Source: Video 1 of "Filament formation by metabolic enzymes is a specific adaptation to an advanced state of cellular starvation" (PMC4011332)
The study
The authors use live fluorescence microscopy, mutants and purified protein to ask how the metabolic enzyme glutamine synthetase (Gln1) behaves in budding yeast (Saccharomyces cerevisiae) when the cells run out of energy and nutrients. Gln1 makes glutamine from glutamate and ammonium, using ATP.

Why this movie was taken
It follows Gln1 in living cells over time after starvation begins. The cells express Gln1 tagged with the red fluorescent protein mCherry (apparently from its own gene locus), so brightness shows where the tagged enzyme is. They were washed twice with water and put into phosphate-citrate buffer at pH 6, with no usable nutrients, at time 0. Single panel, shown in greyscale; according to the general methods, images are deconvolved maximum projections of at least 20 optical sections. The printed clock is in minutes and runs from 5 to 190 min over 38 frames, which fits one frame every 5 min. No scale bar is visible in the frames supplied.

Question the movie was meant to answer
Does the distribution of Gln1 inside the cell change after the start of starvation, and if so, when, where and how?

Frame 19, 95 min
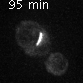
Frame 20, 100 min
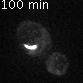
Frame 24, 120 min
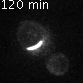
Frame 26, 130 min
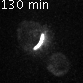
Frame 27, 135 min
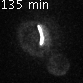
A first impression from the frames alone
The non-assembling cell loses Gln1 signal mainly after its neighbour's filament has formed. The smaller cell's Gln1 haze stays at similar brightness to about 95 min, then falls to about half by 190 min with no assembly of its own. Simple bleaching at constant exposure should dim it from the first frame, so the late onset is unexplained. If this is a bud whose neck is still open, soluble decamers could drain into the large cell, where the filament acts as a sink. Late degradation, slow focus loss or altered display scaling are more ordinary explanations. The movie cannot show whether the neck is open.

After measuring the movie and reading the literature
Filament-free yeast cell dims late in starvation
In one attached pair of starving yeast cells, the smaller cell never builds an enzyme filament, yet its diffuse enzyme signal stays steady for about 95 minutes and then falls to just under 60%; the movie does not show whether enzyme leaks into the neighbour, is lost inside the cell, or only appears to fade.

The tests that would name a cause could not be run: the neck is not visible, the filament is saturated, and none of the four other movies opened holds an equivalent pair. What follows concerns one cell in one movie.

When yeast run out of energy, Gln1 leaves the soluble pool and stacks into filaments. The larger of two touching cells does so from 60-65 min. The smaller cell forms no filament, and the first reader noticed that it still loses its haze, late.

That holds. Its signal is flat or slightly rising to 95 min (+0.53 +/- 0.18% per frame), then falls by 2.95 +/- 0.19% per frame, ending at 0.58 of its plateau. Bleaching from the first frame fits far worse than a flat phase followed by decay. Background, noise, cell radius and edge are steady, so rescaling is excluded and gross defocus unlikely. Dimming starts while the filament is still growing.

Ordinary bleaching looks too weak: Videos 3-5 lose 0.25-0.42% per frame, leaving more than 90% here, if exposures are alike. Maturation hiding early bleaching would need an implausibly large dark pool.

Drainage into the neighbour predicts that the large cell's cytoplasm falls first. One rim measurement said so, with a fitted lag of 21-27 min, though a model without coupling fitted equally well. A second look weakened it: the lead was significant in two of four rim measurements, and one of these was erratic. The half of the small cell facing the neighbour becomes relatively brighter, not dimmer, perhaps from filament glow. A normal open neck should also act much faster (inference).

The large cell's rim ends near the same fraction as the small cell in three of four measurements. That would suit a shared imaging loss, but the large cell also feeds its own filament. Against a shared loss, the two cells' frame-to-frame fluctuations are uncorrelated, and in Video 2, probably the same session by its drift, a mother's rim falls only about 14%; glow and clipping limit that comparison. Video 2's one tiny bud falls about 20%, with too little gradient to test drainage.

Figure 1D shows the same pair, visibly dimmer at 155 min, without comment in the passages read. I found no report of a filament depleting an attached cell. I rate shared imaging loss at 35%, loss within the cell 30%, drainage 20% and masked bleaching 15%. The dimming is real in the pixels; its cause is open.

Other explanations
1. Cell-autonomous late loss in the small cell (degradation, leakage, failing cell), about 30%. For: flat-then-decay without coupling fits (AIC 27.3); outline is kept. Against: no direct evidence.
2. Drainage through the neck to the filament sink, about 20%. For: with the segmented rim, a relay model fits with a 21-27 min lag (AIC 27.5-30.2, against 68-83 for instant tracking). Against: the uncoupled model fits as well; the order of events fails a re-measurement. Small-to-rim ratio at 85-140 against 35-80 min rises by 0.133 (log; p = 0.0008) with the segmented rim, but by 0.071 (p = 0.15) along rays over the same arc and -0.005 (p = 0.92) along the top; the left arc gives 0.256 (p = 0.03) but jumps between 0.54 and 0.81. The lag is thus significant in 2 of 4 measurements (p values ignore serial correlation). No depletion on the near side: near/far ratio rises from 1.04 to 1.23, opposite to drainage unless filament glow causes it. An ordinary open neck should equilibrate in seconds to a minute (my estimate), so a 20-min lag needs a constricted neck or slow decamers. Neck not visible.
3. Bleaching masked early by mCherry maturation, about 15%. For: bends the curve the right way. Against: the fit needs a dark pool eight times the visible one, or 56% dark at a 40-min half-time, while a yeast mCherry fusion showed about 5% (PMC5802385).
4. Plain bleaching from frame 1: rejected. Videos 3-5 lose 0.25-0.42% per frame, predicting 0.92-0.95 left after 19 frames; exposure may differ and synthesis may hide loss.
5. Display rescaling: rejected.

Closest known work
Nearest: PMC4011332 (source, opened in passages and Fig 1D): same pair, dimming visible; left as new is only its measured time course in one cell, since the passages read contain no measurement or comment.
PMC4850707 (opened in passages): energy-depleted yeast lose particle mobility while 54 kDa mCherry-GFP diffuses normally; bears on decamer crossing, but no mother-bud exchange in the passages read.
PMC4175738 (opened in passages): buds more acidic than mothers near the cortex; would predict earlier assembly in buds, opposite to this pair; no Gln1 in the passages read.
PMC5802385 (opened in passages): mCherry maturation in yeast, used against rival 3.
PMC4232767 (abstract only): asymmetric inheritance of CTP synthase filaments in fission yeast; not drainage of soluble enzyme.
Searches 21, 22, 24, 27, 29 and 36 returned no report of a filament depleting soluble enzyme from an attached cell.

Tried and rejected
My first version put drainage at 35% because the large-cell rim seemed to fall first; re-measurement without segmentation supported that lag in only 2 of 4 rim measurements, so it was lowered. Single-exponential bleaching and rescaling rejected. Whole-rim and fixed-cap measurements were contaminated by segmentation errors and the filament; the segmented upper-left rim's own breakpoint is unbounded in practice (10-172 min). First filament area included the printed clock, redone in a check. First Video 2 bud tracker locked on the filament, replaced and checked by eye. One run failed on a function argument. Video 2 background is clipped at zero, so its percentages are approximate.

